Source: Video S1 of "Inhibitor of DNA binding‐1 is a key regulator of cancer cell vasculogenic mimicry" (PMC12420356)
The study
The authors compare gene expression in human cancer cells grown flat on tissue culture plastic with cells seeded on Matrigel, a basement membrane gel, and test how a transcriptional regulator, ID1, affects the cells' behaviour in the gel assay.

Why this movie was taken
It shows the basic Matrigel assay over time. The cells are MDA-MB-231-LM2, a human triple negative breast cancer line; no knockdown or inhibitor is mentioned for this movie. About 1.75-3.5 x 10^4 cells were seeded onto a layer of Growth Factor Reduced Matrigel and imaged on a disk confocal live microscope (CV100). Single greyscale panel, apparently transmitted light; no fluorescent marker is stated. The printed clock runs from 0 to 1 day 0 h 50 min 21 s over 150 frames, so about 10 min per frame. Scale bar 100 µm.

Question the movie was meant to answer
How do the shape, position and arrangement of the cells change, if at all, during about a day on Matrigel?

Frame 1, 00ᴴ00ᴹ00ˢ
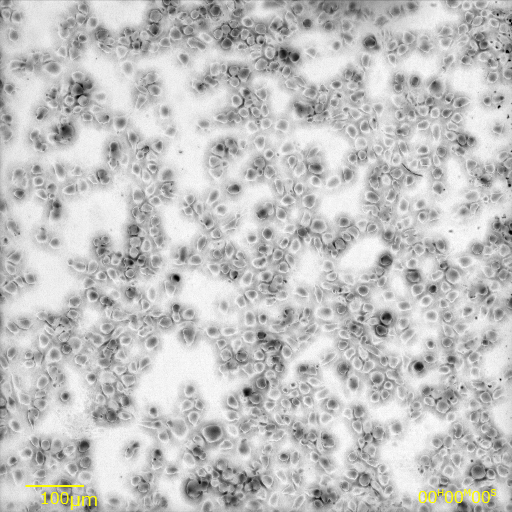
MDA-MB-231-LM2 cells, a lung-metastatic derivative of a mesenchymal-like triple negative breast cancer line, have been seeded on a soft basement membrane gel made mostly of laminin and collagen IV. In other work, such cells grip these proteins through integrins, pull on them with actomyosin and extend protrusions. Because the gel is far softer than plastic, it can deform and carry tension between neighbours, and aggressive tumour cells on Matrigel often gather into cords or networks, a behaviour called vasculogenic mimicry. The movie tests whether these unperturbed cells reorganise, giving a baseline for the ID1 experiments; it cannot itself show what ID1 does.

At clock zero the population is still mostly single cells, each about 15-20 µm across, with separate outlines even where they touch. Most are round, oval or bluntly angular, and a minority are already spindle-shaped, so attachment and early spreading have probably begun. The cells lie in crowded, irregular patches around bare gel, some of it 100 µm wide. This patchiness probably reflects uneven settling, though early migration before filming could contribute. Scattered darker, rounded cells and small clumps may sit above the layer or be poorly attached or dying; contrast alone cannot decide. No continuous cords of elongated cells are evident yet.

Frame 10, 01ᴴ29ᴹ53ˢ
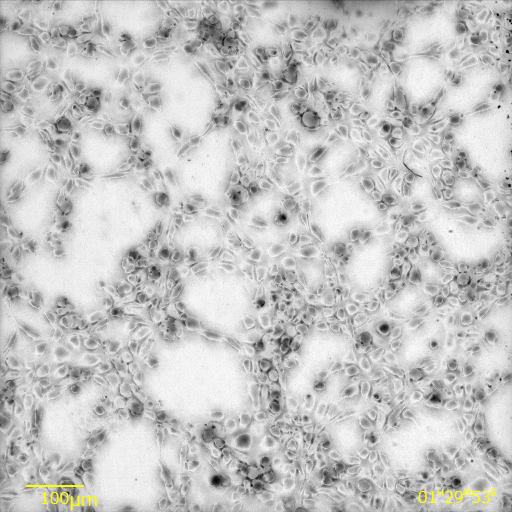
The cells are reorganising from loose patches into an early network, by pulling and moving rather than by growth, since 90 min is far too short for division to matter. Many blunt cells have become spindles aligned along the edges of bare gel or pointing toward small clumps, as in the upper right, where they converge like spokes.

Between two gaps near the centre-left, a row of separate blunt cells has drawn into a single file by about 40 min, then stretched into a thin end-to-end cord. Below it, a small tongue of cells has withdrawn into the rim, and the lower gap has widened and rounded. Smooth rims and straight cords suggest tension along the cell chains, probably from actomyosin pulling through cell–cell and cell–gel contacts. Active migration along the neighbours or cells being carried by deforming gel could both contribute; without markers in the gel, the movie cannot separate them. Many cells remain rounded, and the strands between gaps are still mostly several cells wide.

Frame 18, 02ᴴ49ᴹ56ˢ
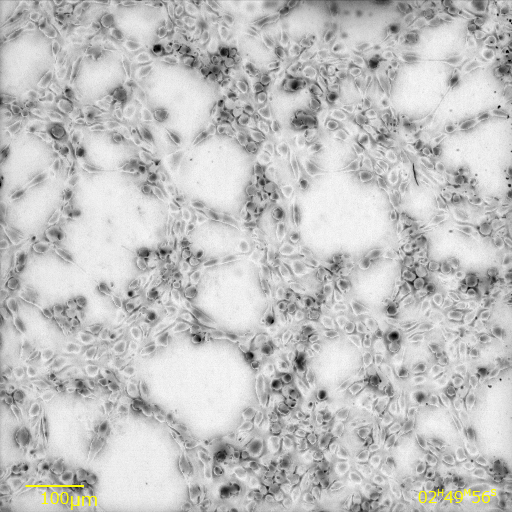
The network is coarsening: some gaps grow while others shrink or fill, as cells are drawn into fewer, tighter strands and clumps. The gap right of centre widens progressively from about 110 to 160 µm. The cells beneath it thin to a strand one or two cells wide, while the open area below that strand narrows. A small gap farther below fills with cells over the same interval, so the cells are being redistributed rather than lost.

Where strands meet to the right of these gaps, previously scattered cells have packed into a clump of rounded cells, most clearly by about 2 h 40 min. In the upper right, cells now form a longer single-file cord, and neighbouring cells span bare gel with long, thin processes. Tension probably builds along such bridges and pulls cells toward the junctions, although directed crawling could give the same pattern. The earlier centre-left cord persists, so that connection is not transient, but many strands remain broad and the network is immature.

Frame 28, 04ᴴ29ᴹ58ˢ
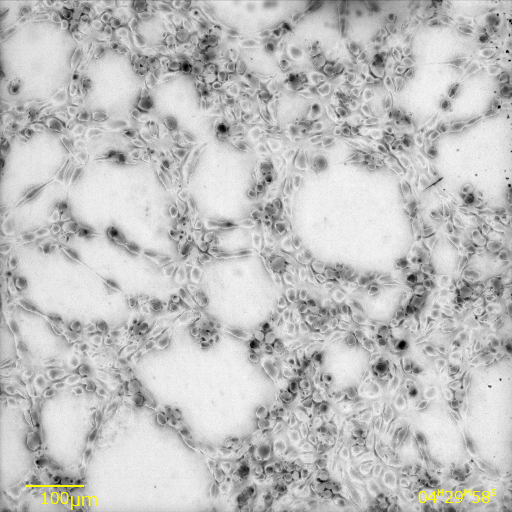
The network is now adding connections as well as coarsening, because cells are crossing bare gel in two ways. Low in the large left gap, single cells on facing rims are joined by one long, fine process by about 3 h 10 min, and this diagonal thread, with a spindle-shaped cell at each end, still holds at 4 h 30 min. Higher up, a few cells file out from the clump on the right of the gap between about 3 h 10 min and 3 h 40 min, with a dark, rounded cell at the tip. The chain then elongates more slowly, and cells from the opposite rim reach toward it until only a short space separates them. That outward movement is hard to explain by a taut rim simply retracting. Active crawling probably contributes, perhaps guided by gel that the facing cells have pulled into alignment, though matrix fibres are not visible.

Contraction probably continues elsewhere: the gap right of centre widens to about 200 µm, pushing its lower strand into the shrinking space below. The two centre-left cords persist and draw closer together, while rounded cells collect into compact clumps along the upper rim of the lower gap.

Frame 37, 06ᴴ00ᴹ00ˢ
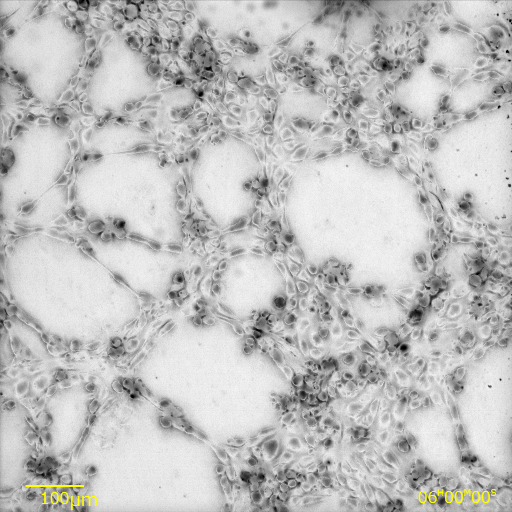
The network is sorting into thin connecting cords and compact nodes, and the multicellular bridge across the large left gap is now complete. Its leading cell met the cells reaching from the opposite rim by about 5 h; they then packed into a clump within the cord, so crawling has probably made a lasting connection. The diagonal thread below it also holds.

Around the gap right of centre, now about 240 µm wide, the lower strand thins to a single spindle-shaped cell by about 5 h 20 min, while its neighbours gather into clumps at either end. The strand does not break, which suggests that cells move along it or are pulled toward the nodes faster than it loses adhesion. A broad strand in the upper left likewise opens into a thin, tethered cord.

Below, cells fill a small gap by 6 h while a large clump compacts beside it. Cell–cell adhesion and contraction probably favour this packing, but wide sheets remain, so remodelling is still uneven.

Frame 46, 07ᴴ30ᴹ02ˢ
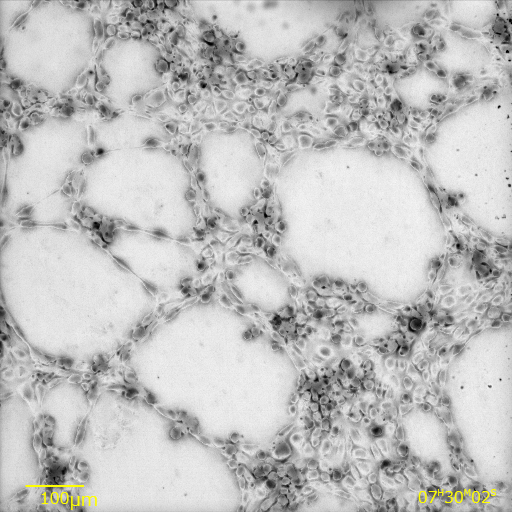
The network is coarsening by merging cords as well as thinning them. The clump within the completed bridge is drawn into the neighbouring centre-left cord, mostly between 6 h 40 min and 7 h, and now forms a node where the two cords fork. Adjacent cords under tension tend to zip together from their junction, so pulling combined with cell–cell adhesion probably explains this, though crawling may help.

The gap right of centre reaches about 280 µm as its lower strand bows toward the sheet below, narrowing the space between. The clump at that strand's left end spreads into a row of rounded cells along it, while the elongated group at the other end compacts around a dark, rounded cell. Material therefore does not flow only from cords into nodes, as the previous interval suggested; cells can also return and reinforce a strand. The small central gap narrows, but the lower-right sheet stays broad and crowded, perhaps because few open edges let it contract into cords.

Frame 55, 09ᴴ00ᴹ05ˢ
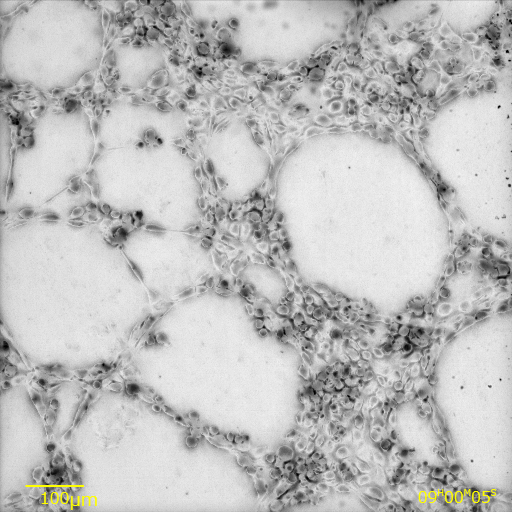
The network is simplifying as small gaps close and cords merge, leaving fewer, larger openings. Below the gap right of centre, the bowed strand draws against the lower-right sheet, and cells steadily fill the space between them by about 8 h 40 min. That large gap, now about 300 µm across, also becomes rounder as its upper rim retreats and rim cells line up along the edge. In the lower left, two cords pull together above their shared clump, turning the gap between them into a narrow V, as zipping would predict. Two small upper-right gaps also fill.

Pulling on rims probably widens large gaps while crawling and cell–cell adhesion seal small ones, though their separate shares remain unresolved.

On the fine thread crossing the centre-left gap, a lone spindle-shaped cell gives way to a clump of rounded cells after about 8 h 20 min, probably as a dark neighbour travels along the thread to join it. The thread holds, so even slender connections can support cells.

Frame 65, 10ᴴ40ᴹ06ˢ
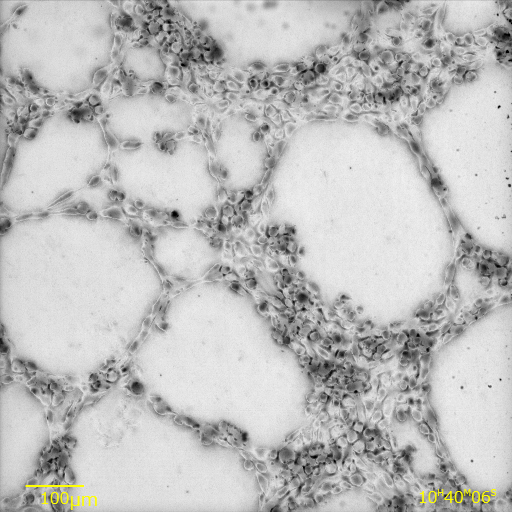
The network keeps coarsening, but a connection now seems to fail for the first time. On the fine centre-left thread, the rounded cells shift toward the right-hand strand, spread briefly into a row by 9 h 50 min, then ball up. Meanwhile a pale cell on the opposite cord, which had spread a long process along the thread, shortens into a spindle. By 10 h 40 min no thread is visible across the roughly 20 µm between them. My remark that slender connections can support cells therefore held only temporarily: probably opposing pull and cell–cell cohesion outcompeted a thread too thin to last.

The neighbouring fork behaves differently. Its dense node loosens as cells spread down the descending cord, thickening it while the gap beside it shrinks. Zipping of the lower-left cords is essentially complete, and the small central gap has filled.

Clumps are also consolidating at rims, with one bulging into the gap right of centre and another packing beside the upper opening. Cohesive contraction probably drives this rounding, although local crowding could also push cells outward.

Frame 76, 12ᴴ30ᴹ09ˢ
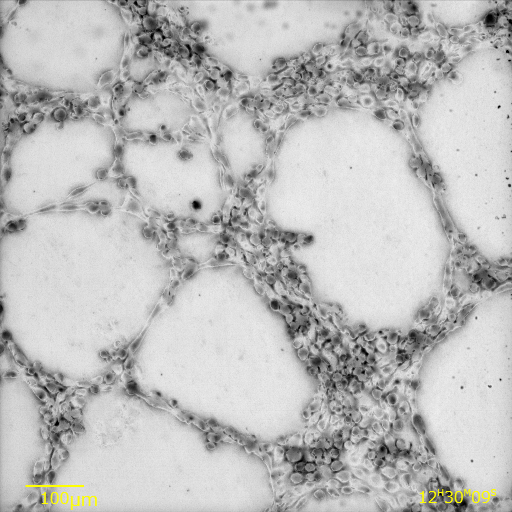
The network repairs the connection I said had failed. By 11 h the spindle-shaped cell and the clump facing it across the centre-left gap have met, and by about 11 h 10 min their cells form a continuous, straight cord that is still there at 12 h 30 min. The break was therefore brief, or a process too fine to see still spanned it. Crawling toward each other and re-adhesion probably restored the link. One rounded cell drops away into the gap as the clump unpacks into the cord, and a very dark cell later separates from the cord below; both may be poorly attached or dying.

Cells also advance again over bare gel: the clump bulging into the gap right of centre narrows into a blunt, multicellular finger from about 11 h 20 min, resembling the early stage of the earlier bridge. That argues against simple cohesive rounding there.

Elsewhere coarsening continues: the small gap below the fork shrinks from roughly 110 to 60 µm wide, while the largest opening changes little, so its expansion has slowed.

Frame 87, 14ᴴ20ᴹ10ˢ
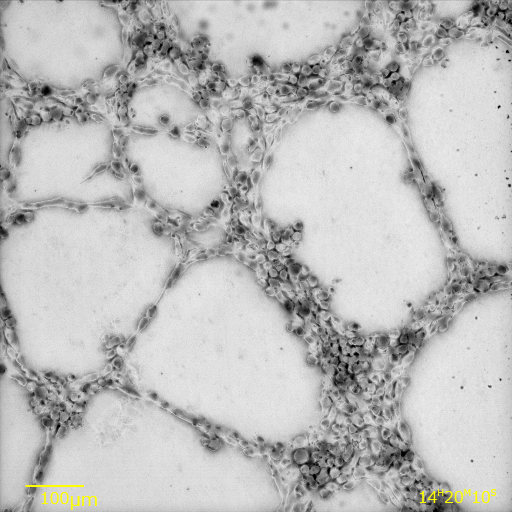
The network is pruning one branch while reinforcing its neighbour. In the left fork, the spindle-shaped cell on the upper branch stays tied to the lower cord by a fine, beaded process until about 13 h 40 min. The process then lets go and is drawn in as the cell joins the upright strand. Between about 13 h 50 min and 14 h 10 min the lower cord's blunt end becomes pointed and meets the pale, spread cell facing it, making that cord straight and continuous. Tension probably favours the better-supported path, although crawling could also move the cells.

The straight cord repaired earlier is less secure. The rounded cell left behind touches it again by about 13 h, but another rounded cell moves out above it and narrow gaps open along it from about 13 h 20 min. A rim cell contacts the very dark cell by about 13 h, and by 14 h 20 min the dark cell lies against the rim, so isolation did not mean permanent detachment.

The finger right of centre shortens into a blunt clump, so its advance did not become a bridge. Below, the broad sheet narrows from roughly 180 to 140 µm as gaps on both sides encroach, suggesting delayed contraction.

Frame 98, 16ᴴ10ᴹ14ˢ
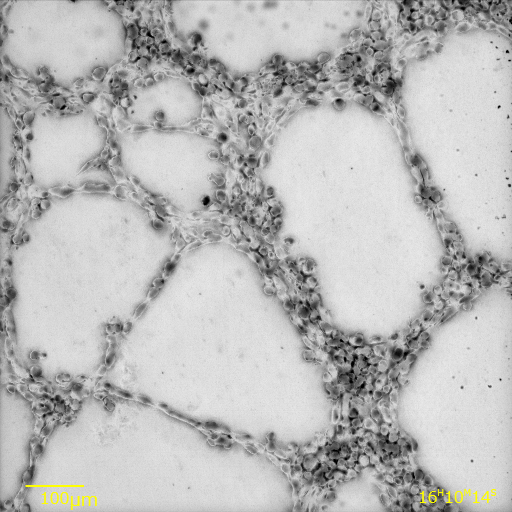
The network is closing its smallest gaps and straightening its narrow connections. The gap below the fork and the slender opening in the strand above it are both filled by about 16 h, mostly by pale, spread or elongated cells, so here spreading and crawling probably contribute alongside packing. The short upper cord, still irregular at 14 h 20 min, becomes a continuous straight line of spindles by about 15 h 20 min, then thins to a fine thread. The lower cord of the left fork thickens and bows upward, shrinking the gap above it, probably under unequal pull from its two sides.

The clump left by the failed finger is largely absorbed into the strand, leaving one rounded cell at the rim. The broad sheet below narrows further, to roughly 110 µm, and cells at its waist now align lengthwise, consistent with tension between its dense ends. The very dark cell again lies just off the rim, so its recovery was only temporary.

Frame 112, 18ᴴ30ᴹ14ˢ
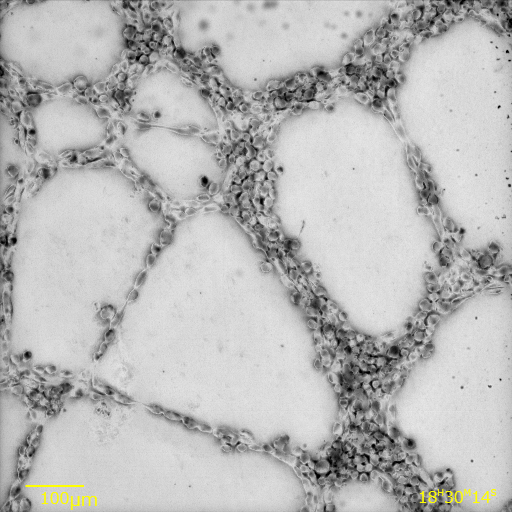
Tension and packing now dominate the network: thick strands compact while slender cords thin at their attachments. In the left fork, the spindle-shaped remnant and the lower cord zip together by about 17 h 20 min. The combined cord then keeps moving upward, reducing the gap above it to roughly 90 µm tall. The triangular opening beside the central strand grows in area by about 30%, while the gap right of centre on the strand's other side shrinks by a few per cent, so openings no longer all expand together.

The short upper cord narrows to a fine neck from about 17 h 20 min, and by 18 h 30 min its left attachment is hardly visible. The long diagonal cord likewise tapers where it meets the lower junction, and a rounded clump bulges from its side. Cells are probably being drawn from these ends faster than they are replaced, but the earlier rupture and repair warns against calling either link lost.

Pale, spread cells in the broad central strand give way to tightly packed, rounded cells, probably through cohesive contraction. The lower-right sheet's waist narrows further, to about 90 µm. The very dark cell remains off the rim, beside another rounded cell.

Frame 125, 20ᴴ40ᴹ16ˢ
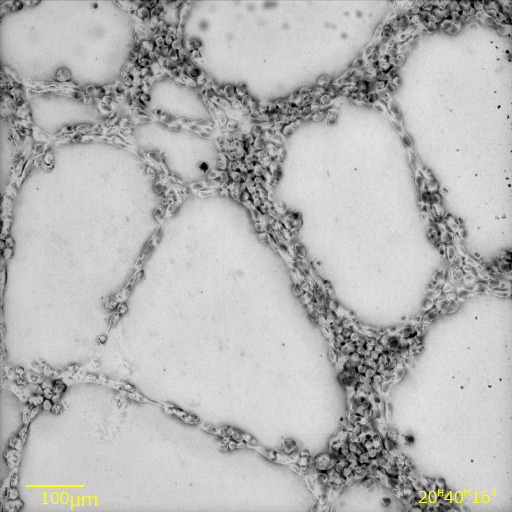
The network reinforces one of the links that looked close to failing, while the other parts and is re-joined only by a thread. The short upper cord's left attachment regains elongated cells by about 19 h 10 min, and a continuous, thicker row spans it from 19 h 40 min. Cells probably crawl in along the remaining processes and re-adhere, so a fine neck did not predict rupture. At the lower end of the long diagonal cord, no link is visible from about 18 h 50 min to 19 h 20 min. A pale, web-like foot then spreads from the junction and meets the hanging tip by about 19 h 30 min, after which the tip dwindles to a small rounded cell on a fine thread. The clump on the cord's side packs closer but still protrudes.

The left fork's lower cord moves farther upward, roughly halving the gap above it to about 45 µm, so unequal pull continues. The very dark cell moves about 25 µm upward along with the nearby rim, for most of this time without visible contact; cell-deformed gel may carry it. Its rounded neighbour rejoins the rim. The lower-right waist narrows to roughly 70–80 µm. The gap right of centre has now lost about 15% of its area since 12 h 30 min, while the triangular opening across the central strand keeps growing.

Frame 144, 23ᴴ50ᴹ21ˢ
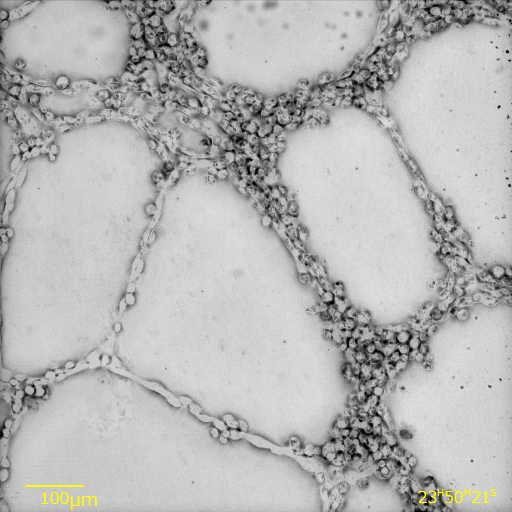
The network strengthens its second failing link and seals small gaps in its crowded upper-left region. At the lower end of the long diagonal cord, the pale, web-like foot broadens and the small cell on the thread lengthens into the cord by about 22 h 20 min, while cells from the cord's clump spread into line above it. The small cell does not return downward: it rises by about 20 µm, and the cord below is drawn up by roughly 30 µm, so the junction follows it into a three-way vertex. That is the shape expected where three strands under tension balance, so the link probably bears load, though its upper contact still looks slender.

The two gaps beside the dense central node shrink unevenly: the upper fills by about 23 h 20 min, while cells cross the lower from about 22 h 20 min and leave only a small space by 23 h 50 min. Pale, elongated cells advance into both, suggesting crawling as well as contraction. The rim reaches the very dark cell near 22 h 20 min, and the cell later lies among rim cells. The lower-right waist narrows to roughly 55 µm. The gap right of centre shrinks by a further 8% or so, whereas the openings at the left and bottom still enlarge.

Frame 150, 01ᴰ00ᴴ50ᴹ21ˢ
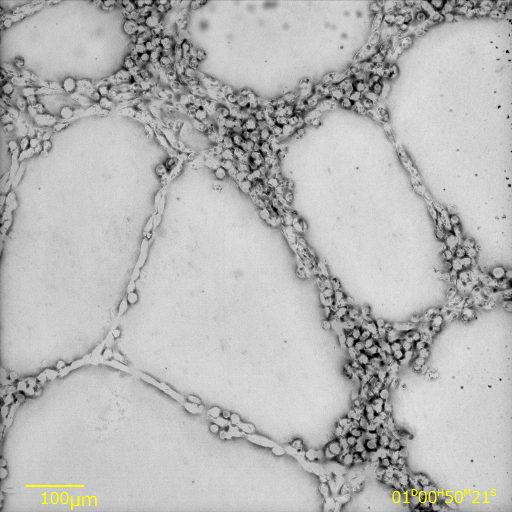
The network ends the day still exchanging cells between its cords and nodes while its overall layout holds. The repaired diagonal cord becomes smoother and more continuous down to its three-way vertex, so that link lasts. The cord running right from that vertex thins instead to a fine thread, as cells gather into a rounded pair and a neighbouring clump. The upper-right cord narrows to a slender neck at its top while cells below pack into a denser node, probably through local contraction and cohesion.

Elongated cells further fill the gap in the left fork, but the small gap beside the central node does not seal as I expected. Its lower strand thins, and the rim retreats from a shrunken, granular cell that is probably dying.

Over about 25 h, separate cells have become a cord-and-node network around large openings. Migration, adhesion and tension probably drive this; lumens, molecular forces and ID1's role are not shown.

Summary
MDA-MB-231-LM2 cells probably organise themselves on Matrigel by pulling on neighbours and soft gel, crawling over it and holding to one another. At 0 h they are mostly separate, blunt or round cells in crowded patches. By 1.5 h many are spindles, and the first cords have formed. By 6 h cords and clumped nodes surround many openings, and cells have bridged a wide gap twice: by a fine process between facing cells, and by files advancing from both rims. From about 7 to 11 h cords zip together, small gaps fill and large openings round up, coarsening the network. From about 11 to 25 h cords thin, break or nearly break, and are repaired, while the broad lower-right sheet condenses from about 180 µm (12 h 30 min) to 55 µm at its waist. Openings also trade area: the gap right of centre stops growing near 12 h 30 min and then loses about a quarter of its area, while the triangular opening across the central strand roughly doubles. By 25 h a few thick strands, slender cords and dense nodes frame roughly ten openings, fewer than half the number at 6 h. Cells are still moving, so the network is maintained dynamically.

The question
The movie answers this clearly for this field: shape, position and arrangement all change. Scattered blunt cells (0 h) become aligned spindles and joined cords (1.5–6 h), then a coarser cord-and-node network (10 h 40 min to 25 h). Elongation is not universal or permanent, since many cells in nodes are rounded at 18 h 30 min and 25 h. Most of the fall in the number of openings occurs in the first 11 h, but remodelling never stops. The mechanism is answered only partly, because unlabelled cells on unmarked gel cannot separate crawling from traction. In A431 carcinoma cells, contraction is thought to tear the cell–Matrigel layer, and blocking non-muscle myosin II slows hole growth (PMC6834294); whether the openings here are bare or torn gel is not shown. Nor does the movie show lumens, ID1's role or a comparison with plastic.

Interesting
1. Failing links are rescued: a cord with no visible link at 10 h 40 min rejoined by 11 h 10 min, and the long diagonal cord, parted near 19 h, was caught by a spreading foot at about 19 h 30 min and thickened by 22 h 20 min. Fine processes or aligned matrix may guide repair. I am confident of the recovery, not the cause; membrane labelling, matrix imaging and laser cutting would test it.

2. The network coarsens somewhat like a foam: small gaps close, several larger openings grow, and three-way vertices form. A contractile model of such layers likewise predicts that holes below a critical size do not expand (PMC6834294). The likeness is limited, because the opening that was largest at 12 h 30 min later shrank. Line tension could still set the layout; tracking vertex angles, with gel beads and myosin II inhibition, would test it.

3. Cells in thick strands and nodes pack as rounded cells while slender cords keep elongated ones. Position may set cell state through tension or crowding, though some rounding could be dying or dividing cells. I am fairly sure of the contrast, unsure of its meaning; single-cell tracking with nuclear, death and adhesion reporters would help.

